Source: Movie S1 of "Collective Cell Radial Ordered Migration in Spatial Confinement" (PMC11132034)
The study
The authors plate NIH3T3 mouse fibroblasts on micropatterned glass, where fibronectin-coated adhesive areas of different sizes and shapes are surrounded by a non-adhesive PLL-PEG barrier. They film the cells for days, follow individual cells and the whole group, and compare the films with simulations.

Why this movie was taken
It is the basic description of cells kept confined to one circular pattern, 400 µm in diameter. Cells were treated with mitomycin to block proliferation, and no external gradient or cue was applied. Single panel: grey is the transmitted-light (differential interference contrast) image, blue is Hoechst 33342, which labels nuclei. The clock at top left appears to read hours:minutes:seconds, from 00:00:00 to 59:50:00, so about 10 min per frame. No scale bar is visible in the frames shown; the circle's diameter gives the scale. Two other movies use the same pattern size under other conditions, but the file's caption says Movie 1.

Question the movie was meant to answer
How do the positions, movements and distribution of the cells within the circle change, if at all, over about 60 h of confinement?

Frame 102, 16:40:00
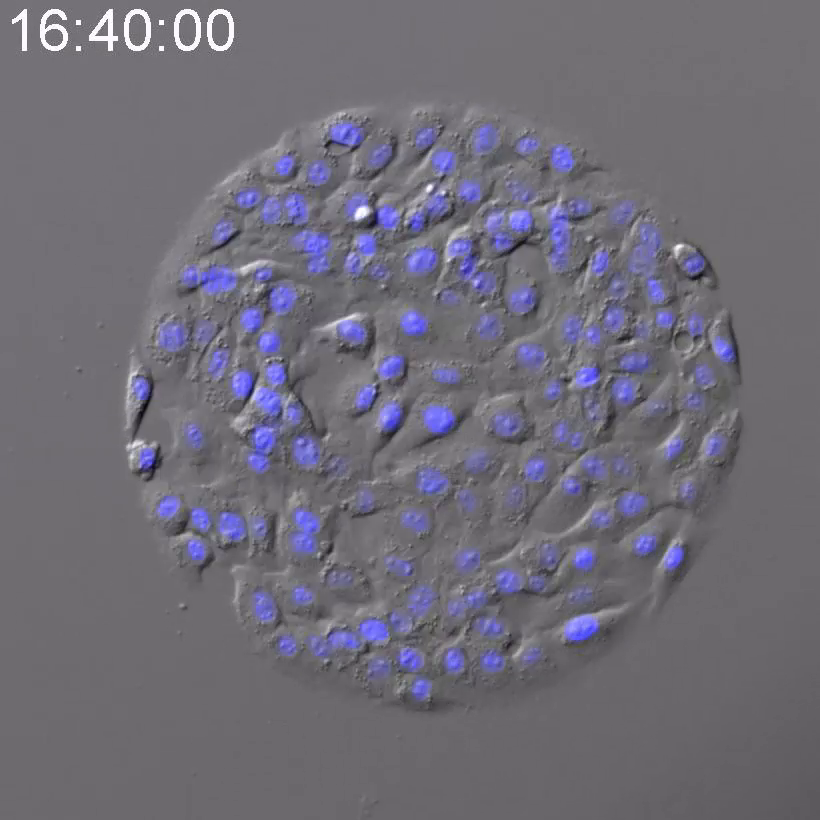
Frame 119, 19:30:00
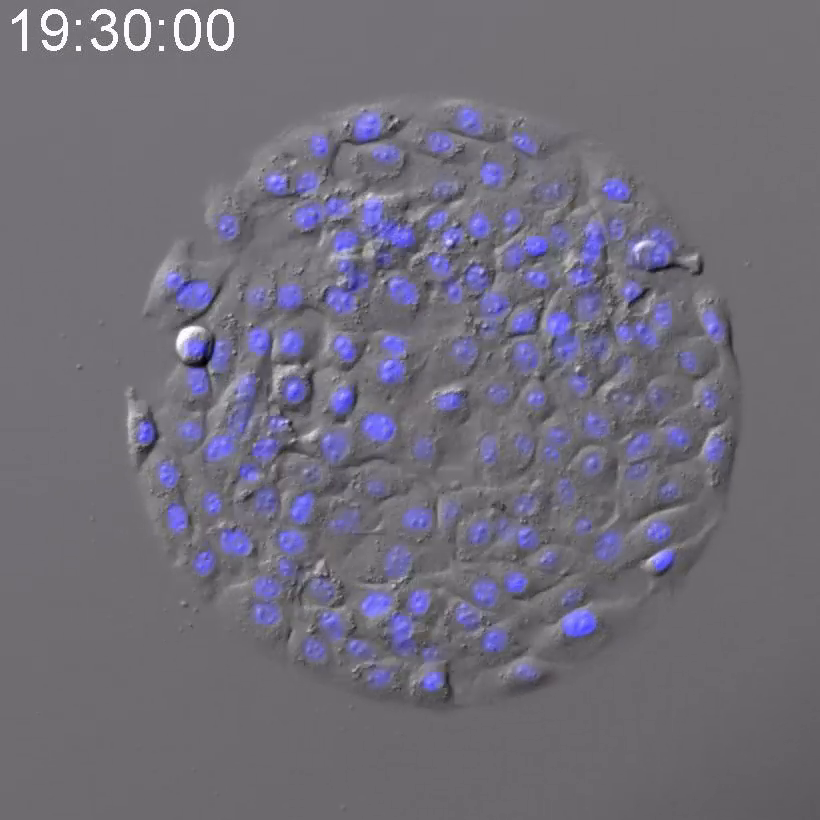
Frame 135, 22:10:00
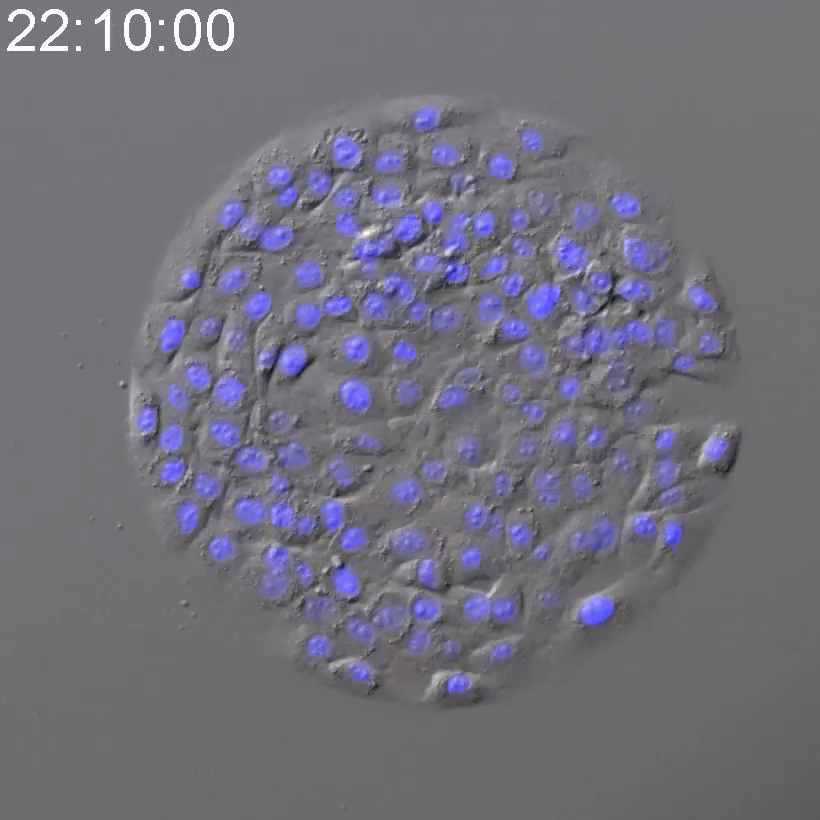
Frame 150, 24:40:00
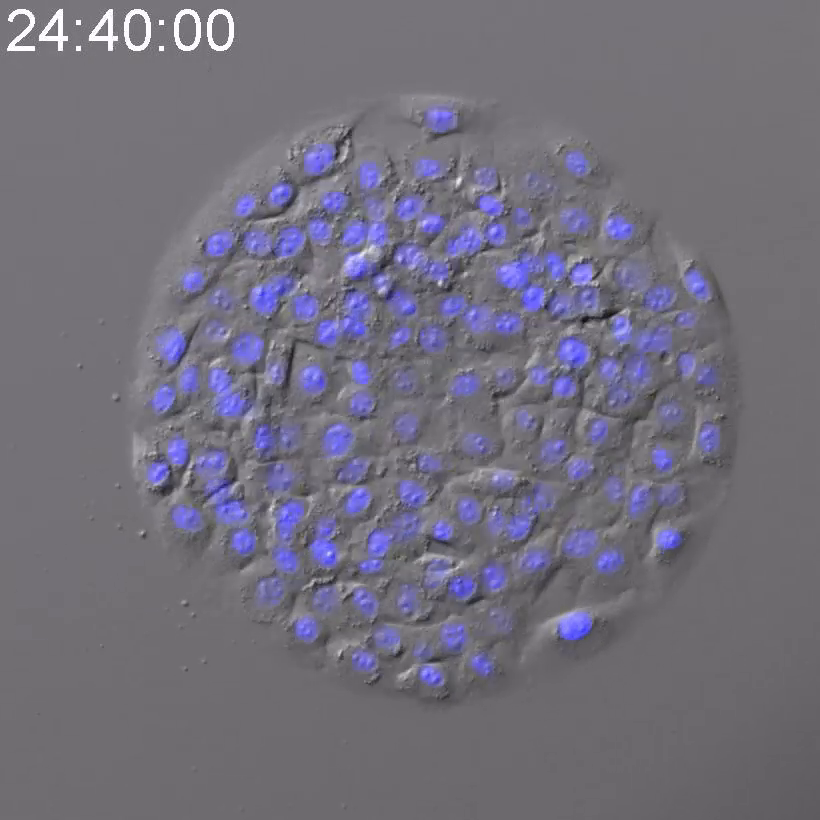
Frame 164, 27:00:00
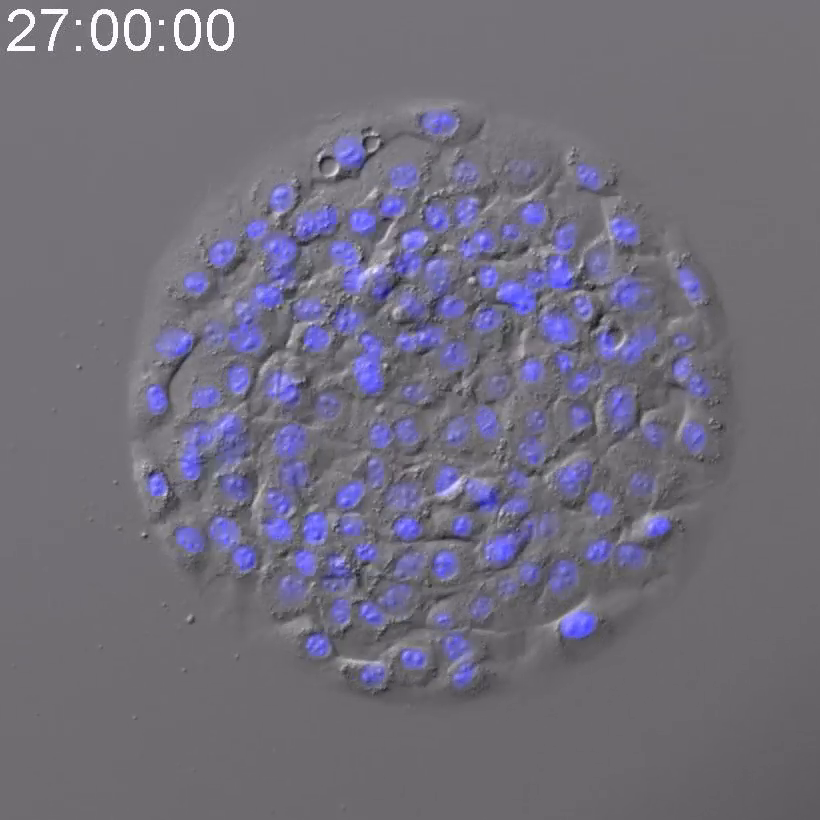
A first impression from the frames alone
Nuclei leave the rim while a thin fringe keeps covering it. Seen: nuclei in the outermost quarter of the area fall from about 25% at 11:00 to about 1% by 35:20, yet thin, smooth or ridged material still reaches most of the barrier at 59:50. The system therefore does not behave like a drop that shrinks off its substrate; cell bodies and nuclei move in while the adhesive area stays occupied. Inference: outer cells may polarise radially with long anchored lamellae, and the nucleus may sit at the inner, contractile end. The fringe could also be partly deposited matrix or cell remnants instead of living lamella, which the transmitted-light image cannot separate. The background does not explain this uncoupling.

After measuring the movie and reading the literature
Nuclei leave the rim; thin edge keeps moving
In one round patch of crowded fibroblasts, almost all nuclei leave the outer quarter of the area, yet a thin sheet, most of it constantly moving, still covers most of the patch out to its border.

What was not shown comes first. No cell outline is visible, so nobody can yet say which nucleus owns which stretch of rim, and my geometric test for off-centre nuclei failed: shrinking the early pattern inward reproduces the apparent offset (21.5 um against 17 observed). An outward crescent of granules also failed measurement. Contraction was not tested.

What is there is clear in this one disc. Fibroblasts confined to a 400-um circle pile up towards the centre. Nuclei in the outer quarter of the area fall from 37 of 137 at 11 h to 2 of 136 at 35 h and 2 of 137 at the end. The outermost nuclei retreat from about 16 to 52 um from the barrier. The rim they leave is not bare. Near the end, 22 of 24 sectors are at least half covered by material that changes within two hours, and 86% of the outer tenth of the radius is covered, against 1-6% outside. At a stricter threshold 16 of 24 sectors pass, and one stretch clearly retracted. So 'most of the barrier' is right, 'all' is not.

Is the fringe alive? About 63% of the ring is strong texture that turns over within an hour; 37% is weak and slower, and could include matrix. Ridges move between frames, and a cell extended along a stretch that had retracted, one event. One bright nucleus moved from 11 to about 42 um from the rim while thin material stayed outside it. I conclude mostly living lamella; why nuclei sit inward remains open, and large or elongated rim cells with centred nuclei explain it about as well as the proposed polarity.

The pattern repeats, more weakly, in the 1200-um circle (11.7% of nuclei left in the outer quarter). It is partial in the stirred disc, where nuclei remain at the rim. Without calcium cells do not shift inward, but the rim is covered there too, so coverage by itself is not special.

The source paper reports the nuclear half as its main finding and locates cells by nuclei. Its images show the fringe without comment in what I read. The nearest known case is enlarged, attached rim cells around a condensing fibroblast layer (PMC8478414); outward protrusion with inward flow is also known (PMC11285874). What remains is a caution: falling nuclear density at a rim does not mean the rim was abandoned.

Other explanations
1. Cells enlarge or elongate with centred nuclei. For: area nearest to each rim nucleus goes 865 to 2590 um2, above the 2040 expected from shrinking the pattern alone, and the offset equals geometry. Against: rim distance (52 um) exceeds half tangential width (31 um), but those widths are also Voronoi estimates. About 0.45, not excluded.
2. Deposited matrix or remnants. For: 37% of the ring is weak and slow; static-looking streaks at the left. Against: 63% changes strongly within 1 h; moving edges; one re-covering event. About 0.12 as the main content, likelier as a minor part.
3. Nuclei present but too dim. Against: two thresholds and total blue agree, total count stable, none noticed in DIC. About 0.02.
4. Whole-sheet dewetting off the barrier. Against: 22 of 24 sectors still covered. For locally: 2 of 24 sectors below half, and a clear retraction.
5. Compression, defocus or drift. Against: same measure gives 1-6% outside. About 0.03.

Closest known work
Nearest: PMC8478414 (opened by keyword): rat embryonic fibroblasts on 344-um circles; on rigid patterns boundary cells stay, enlarge and align radially, while the layer tends to condense and retracts only on soft substrates. Same: contracting fibroblast layer with enlarged, attached rim cells. Differs: cell line; its 3T3 rim cells were circumferential at 24-48 h. Left as new: in long-confined 3T3 cells, nuclei clear the outer quarter while the rim stays mostly covered (1 disc counted).
PMC11285874 (opened by keyword): confined aggregates on soft gel, protrusions within about 15 um of the boundary, inward bulk flow. Same: outward edges with inward bodies. Differs: 3D aggregate, cyclic, about 15 um/h.
PMC8043254 (opened by keyword): wound-edge 3T3 nuclei move away from the leading edge with actin flow. Differs: LPA-stimulated wound, no barrier; this mechanism is untested here.
PMC11132034 (source; opened): nuclear redistribution only.

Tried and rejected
Voronoi offset as evidence of nuclear eccentricity: rejected, geometric null gives 21.5 um against 17 observed. Granule crescent outside rim nuclei, suggested by eye: fine texture was lower outward than tangentially at all 19 times (outer above tangential in 0-17% of 24 sectors), though neighbours confound it; not claimed. Static texture coverage: threshold-dependent, 41% against over 90%. Decorrelation alone as proof of life: rejected, background decorrelates too. Automatic track of the bright nucleus beyond about 38 h: the output freezes on one spot, discarded. Movie 6 circle fit is about 4% too large by my reading, biasing coverage down.

